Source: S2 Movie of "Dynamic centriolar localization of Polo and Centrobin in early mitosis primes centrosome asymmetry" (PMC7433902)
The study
The authors use fixed super-resolution and live imaging of neural stem cells (neuroblasts) in Drosophila larval brains to ask how the two centrosomes of a cell come to differ, and whether this matters for their activity as microtubule organizing centers (MTOCs) and for spindle orientation. Earlier work showed that in normal neuroblasts only one of the two centrosomes, the one carrying the protein Centrobin (Cnb), is an active MTOC in interphase.

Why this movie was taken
Cnb is fused to the PACT domain of Plp, a design meant to tether it to the mother centriole. A neuroblast in an intact larval brain expresses YFP::Cnb::PACT (green) and the microtubule marker mCherry::Jupiter (white), driven by the neuroblast-specific worGal4. Single merged panel, live spinning-disk imaging. The printed clock is hh:mm, from -00:03 to 00:57, about 3 min per frame; 00:00 is telophase. Red and blue arrows mark the centrosomes inherited by the neuroblast and by the ganglion mother cell (GMC), respectively. Scale bar 3 µm.

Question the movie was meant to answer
With Cnb fused to PACT, where is the tagged protein, and how do the centrosomes and the spindle behave over time?

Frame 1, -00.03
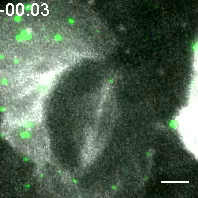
The system is a larval brain neuroblast, a stem cell that divides asymmetrically, renewing itself while budding off a smaller GMC. Its two centrosomes normally behave differently. After division the centriole pair separates. The daughter-centriole-containing centrosome carries Cnb, keeps its pericentriolar material and stays an active MTOC at the apical cortex. The other loses that material, drifts, and matures again only near mitosis. The lasting apical aster helps each new spindle line up with the previous division axis. Tethering Cnb through PACT, which should bring it to the mother centriole, tests whether Cnb's position determines which centrosome nucleates microtubules, and whether this alters spindle orientation.

Now the neuroblast is in mid-division, probably in metaphase or early anaphase: Jupiter marks a spindle of about 9 µm whose two halves are denser than the gap between them, where chromosomes probably lie, and the cell has no furrow yet, although telophase is due in 3 min. YFP::Cnb::PACT forms a small spot at one spindle pole, consistent with a centrosome. The opposite pole has no equally clear spot; one lies slightly beyond the spindle's end, roughly in line and about 11.5 µm from the first, and I can't tell whether it belongs to this cell. The many other puncta lie in neighbouring cells, some perhaps as aggregates of overexpressed protein. Which pole will go to the GMC is not yet evident.

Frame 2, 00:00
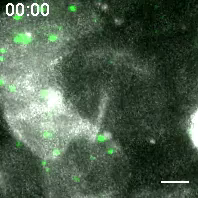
The neuroblast has moved into telophase, dismantling its spindle and keeping mainly the central bundle. Jupiter's roughly 9 µm spindle has become a narrow rod of about 4 µm on almost the same axis. This fits kinetochore and polar microtubules depolymerizing while antiparallel microtubules are bundled, probably by the cytokinetic ring closing around them. The ring is unlabelled, and since the surrounding tissue also shifted, some of the loss could be a change of focal plane.

A faint YFP::Cnb::PACT spot lies beyond one end of the rod, in line with it, and is probably the polar centrosome seen earlier. Jupiter spreads over it as a broad, dim arc lining that side of the cell, so this centrosome probably still holds astral microtubules that now fan out along the cortex. The arc caps the larger daughter, while the rod lies near the opposite end, next to a smaller cell, so the capped daughter is probably the neuroblast and this spot the centrosome it inherits. Near the rod's other end are brighter puncta beside a strongly labelled neighbour, so I can't say whether one is the sister centrosome.

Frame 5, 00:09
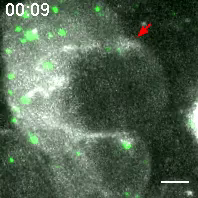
The neuroblast has left telophase and re-entered interphase with an active microtubule organizing center. The straight central bundle is gone from view within 3 min, while the broad telophase arc of Jupiter gathers into a compact, brighter aster at the cortex, on the side away from the presumed GMC. The red arrow identifies this as the neuroblast's inherited centrosome, in line with the faint polar spot seen at telophase, and makes this side apical. The sister centrosome in the GMC is still not identifiable.

The aster then becomes broader and dimmer but keeps its position, so nucleation probably continues, with microtubules spreading along the cortex around a large Jupiter-poor interior, perhaps the re-forming nucleus.

By the end, two faint YFP::Cnb::PACT puncta lie about 1 µm apart at this cortex, one directly beneath the aster. They may be the two centrioles beginning to separate, both carrying the fusion protein. One time point cannot exclude a stray punctum, and whether the second one nucleates microtubules is unclear.

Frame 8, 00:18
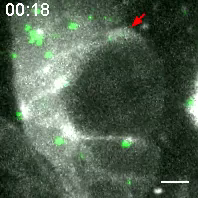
The neuroblast remains in interphase with its apical MTOC active and anchored. For nine minutes Jupiter stays enriched in a broad cap at the same cortical site, still marked as the neuroblast's inherited centrosome, and microtubules probably continue from it around the Jupiter-poor interior. A normal Cnb-carrying centrosome would do the same (PMC10074082), so this cap alone does not show that the fusion has changed anything; the informative question is whether a second centrosome shares it.

Two YFP::Cnb::PACT puncta persist at this site, about 1.3 µm apart at 00:12, 1.1 µm at 00:15 and 1.4 µm at 00:18, which weakens the stray-punctum explanation and favours a separating centriole pair. They show no progressive separation. At 00:15 and 00:18 both lie under the Jupiter cap, although by 00:18 one of them is much fainter. In normal neuroblasts the Cnb-negative centrosome would be expected to lose activity and drift away. Retention of both would fit both carrying tethered Cnb, but I can't resolve two asters. The GMC's centrosome is still unmarked.

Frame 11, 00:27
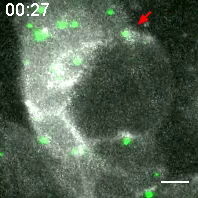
The neuroblast is still in interphase, with no spindle, and its apical microtubule organizing activity has lasted 27 min after telophase. The Jupiter cap stays single through 00:24, then resolves at 00:27 into two patches about 2 µm apart at the same cortex, still marked as the neuroblast's inherited centrosome. One holds a bright YFP::Cnb::PACT punctum, the other at most a faint one. This is the first hint of two separate asters, and could mean that both centrosomes nucleate microtubules and remain apical, as expected if both carry Cnb. It rests on one time point, though. The punctum brightened abruptly, so focus may have shifted, or an aggregate may have moved in.

A bright punctum at the border with an adjacent cell keeps a small Jupiter patch throughout, so it may be an active centrosome, but its owner is unclear. In the adjoining cells, probably earlier progeny, dense Jupiter patches spread into rims, suggesting their microtubules are rearranging. The GMC's centrosome remains unmarked.

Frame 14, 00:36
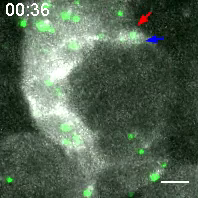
The neuroblast is still in interphase, but both of its centrosomes now appear to lie within one active apical MTOC. The blue arrow joins the red one at the same Jupiter cap, so here it marks the centrosome of this neuroblast that the next division will pass to its new GMC, not one inside the existing GMC.

The two patches seen at 00:27 do not separate further. Jupiter forms a single cap at 00:30 and 00:33 and still does at 00:36. At 00:30 the cap holds three YFP::Cnb::PACT puncta, one bright and two dimmer ones about 1.4 µm apart; at 00:33 and 00:36 the bright one and one dimmer one, about 1.2 µm apart, are clear. Three puncta are more than two centrosomes need, so one is probably stray, and the bright one that appeared at 00:27 is a candidate. A normal Cnb-negative centrosome should by now have lost its aster and drifted away. Retention of both fits tethered Cnb keeping both active and apically held, though two distinct asters are not resolved and I can't assign each arrow to a punctum.

At the opposite border, the Jupiter patch shifts along the edge and fades, leaving puncta with little microtubule signal. This weakens the case for a stable active centrosome there, unless focus changed.

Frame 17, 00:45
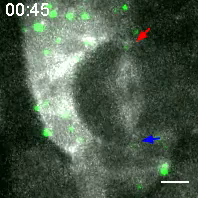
The neuroblast enters mitosis: its two centrosomes separate late, from the same apical site, and build a spindle that then turns sharply. At 00:39 the single Jupiter cap has resolved into two patches about 4 µm apart, each with a faint YFP::Cnb::PACT punctum. This supports the earlier inference that both centrosomes carry the fusion and nucleate microtubules, with neither having drifted basally beforehand. A brighter punctum stays near the old cap, outside both poles, through 00:45, so the bright one that appeared in the cap at 00:27 was probably not a centrosome of this cell.

By 00:42 the poles are about 7.5 µm apart with Jupiter filling the space between them, so nuclear envelope breakdown has probably occurred. The axis has turned about 20° since 00:39, and the red-marked pole has moved off the apical cap as well. By 00:45 the poles are about 10.5 µm apart and the axis has swung a further 60°, returning the red-marked pole to the former cap and placing the blue-marked one opposite. Neighbouring cells barely move, so this is mostly true spindle rotation. In normal neuroblasts early centrosome asymmetry largely pre-aligns the spindle; here cortical dynein pulling, through Pins and Mud, probably corrects it. A dimmer gap at mid-spindle may hold chromosomes.

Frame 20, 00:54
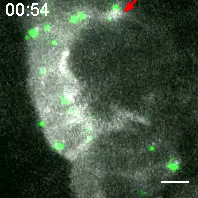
The neuroblast completes another asymmetric division and rebuilds its apical MTOC. At 00:48 the poles lie about 14 µm apart and a column of Jupiter links the daughters, fitting late anaphase; a labelled neighbour already pushes into the indentation between them. By 00:51 the column has shortened to a 2-3 µm rod at the narrow neck, so the furrow has probably compacted the central spindle into a midbody-like bundle. The large daughter remains apical and the smaller GMC lies opposite, so the late rotation still yielded unequal daughters.

The neuroblast's inherited centrosome, a single YFP::Cnb::PACT punctum, sits beneath a broad apical Jupiter band at 00:51, which gathers into a compact aster at 00:54. This repeats the sequence of the first division, about 51 min earlier, from telophase arc to compact aster. At 00:54 a second, brighter punctum touches the outer side of the aster, about 1.4 µm away, but puncta already lay outside the neuroblast there at 00:51, so it probably belongs to the overlying tissue and is not evidence of a tagged centriole pair. The GMC's centrosome is faint at 00:48 and then unmarked, so its activity stays unresolved.

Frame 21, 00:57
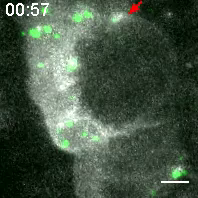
The neuroblast is back in interphase and again keeps its apical MTOC. Six minutes after the late central spindle was seen, Jupiter still forms a compact, slightly flattened focus of about 1.5 µm at the cortex, at the inherited centrosome, beside a large Jupiter-poor interior where the nucleus is probably re-forming. One faint YFP::Cnb::PACT punctum lies in this focus, and the brighter one that touched its outer side at 00:54 is gone, as expected if that one lay outside the cell. The inherited centrosome therefore shows no resolved pair yet, and its next centriole separation is not recorded.

Between the neuroblast and its presumed GMC, the short Jupiter streak gives way to a thinner, fainter line continuous with the labelled neighbour. This fits loss of the central spindle remnant, with a neighbour's process wedged between the daughters, though a midbody is not resolved. In the adjoining progeny, Jupiter rearranges into a rim around a dimmer interior, and another patch gathers beside a punctum, possibly an active centrosome. The new GMC's centrosome remains unmarked, so its activity stays unknown.

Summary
A neuroblast divides asymmetrically to renew itself and produce a smaller GMC. Normally its Cnb-carrying centrosome keeps an apical aster through interphase, while the other loses activity and drifts away (PMC10074082). Here the neuroblast passes from metaphase or early anaphase (-00:03) to telophase (00:00), when a dim Jupiter arc spans the apical side; this gathers into a compact aster at 00:03. Jupiter stays enriched there through interphase, usually with two YFP::Cnb::PACT puncta 1-1.5 µm apart. It resolves briefly into two patches about 2 µm apart at 00:27, and by 00:36 both arrows point to the same apical cap. The centrosomes separate widely only as mitosis approaches, about 4 µm apart at 00:39 and 7.5 µm at 00:42. The axis turns about 20° by 00:42 and 60° more by 00:45, probably through cortical pulling, placing the blue-marked pole toward the future GMC. Late anaphase (00:48) leads to unequal daughters, and the neuroblast again holds a compact apical aster at 00:54-00:57.

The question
Partly. YFP::Cnb::PACT marks both separating centrosomes faintly at 00:39, while stronger puncta lie in neighbouring cells. The movie cannot show whether the protein sits on mother or daughter centrioles. The paired arrows at 00:36 and the separation from one apical site at 00:39 favour both centrosomes being active and retained there. The interphase cap is weaker evidence, because the wild-type control (S1 Movie) also keeps one, which is sometimes lobed and has several puncta nearby. The clear difference comes at mitotic entry: in S1 the second aster first appears about 8 µm from the apical one, then lies basally, and the axis turns only about 30°; here the asters emerge side by side and the axis turns about 80°. A neuroblast with nanobody-tethered Cnb (S3 Movie) resembles this cell, with two neighbouring apical asters and a late turn. This supports tethered Cnb making the centrosomes behave alike, though each condition is one cell and continuous activity of each centrosome is not resolved here.

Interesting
The spindle's late rotation leaves its axis at 00:45 within about 25° of the first spindle's, in this plane. Cortical polarity may therefore preserve the division axis without early centrosome separation. I am moderately confident, as tissue shifts and only two divisions are seen. Three-dimensional tracking with labelled Pins or Mud, and their depletion, would test this.

Puncta about 1-1.5 µm apart appear within 9 min of telophase, but the centrosomes separate widely only near mitosis. The centrioles may disengage early while a shared cortical anchor holds them. My confidence is low to moderate, because stray puncta do reach this cortex: a bright one in the cap from 00:27 seems to stay behind when the poles leave, and another touches the new aster at 00:54. A centriole marker such as Asl with super-resolution imaging, or brief microtubule depolymerization, would help.

Some strong puncta in neighbouring cells have adjacent Jupiter patches (00:27, 00:57). Inherited fusion protein might keep progeny centrosomes active, or aggregates might nucleate microtubules. My confidence is low. Asl and γ-tubulin labelling, plus microtubule regrowth after cold treatment, would distinguish these.

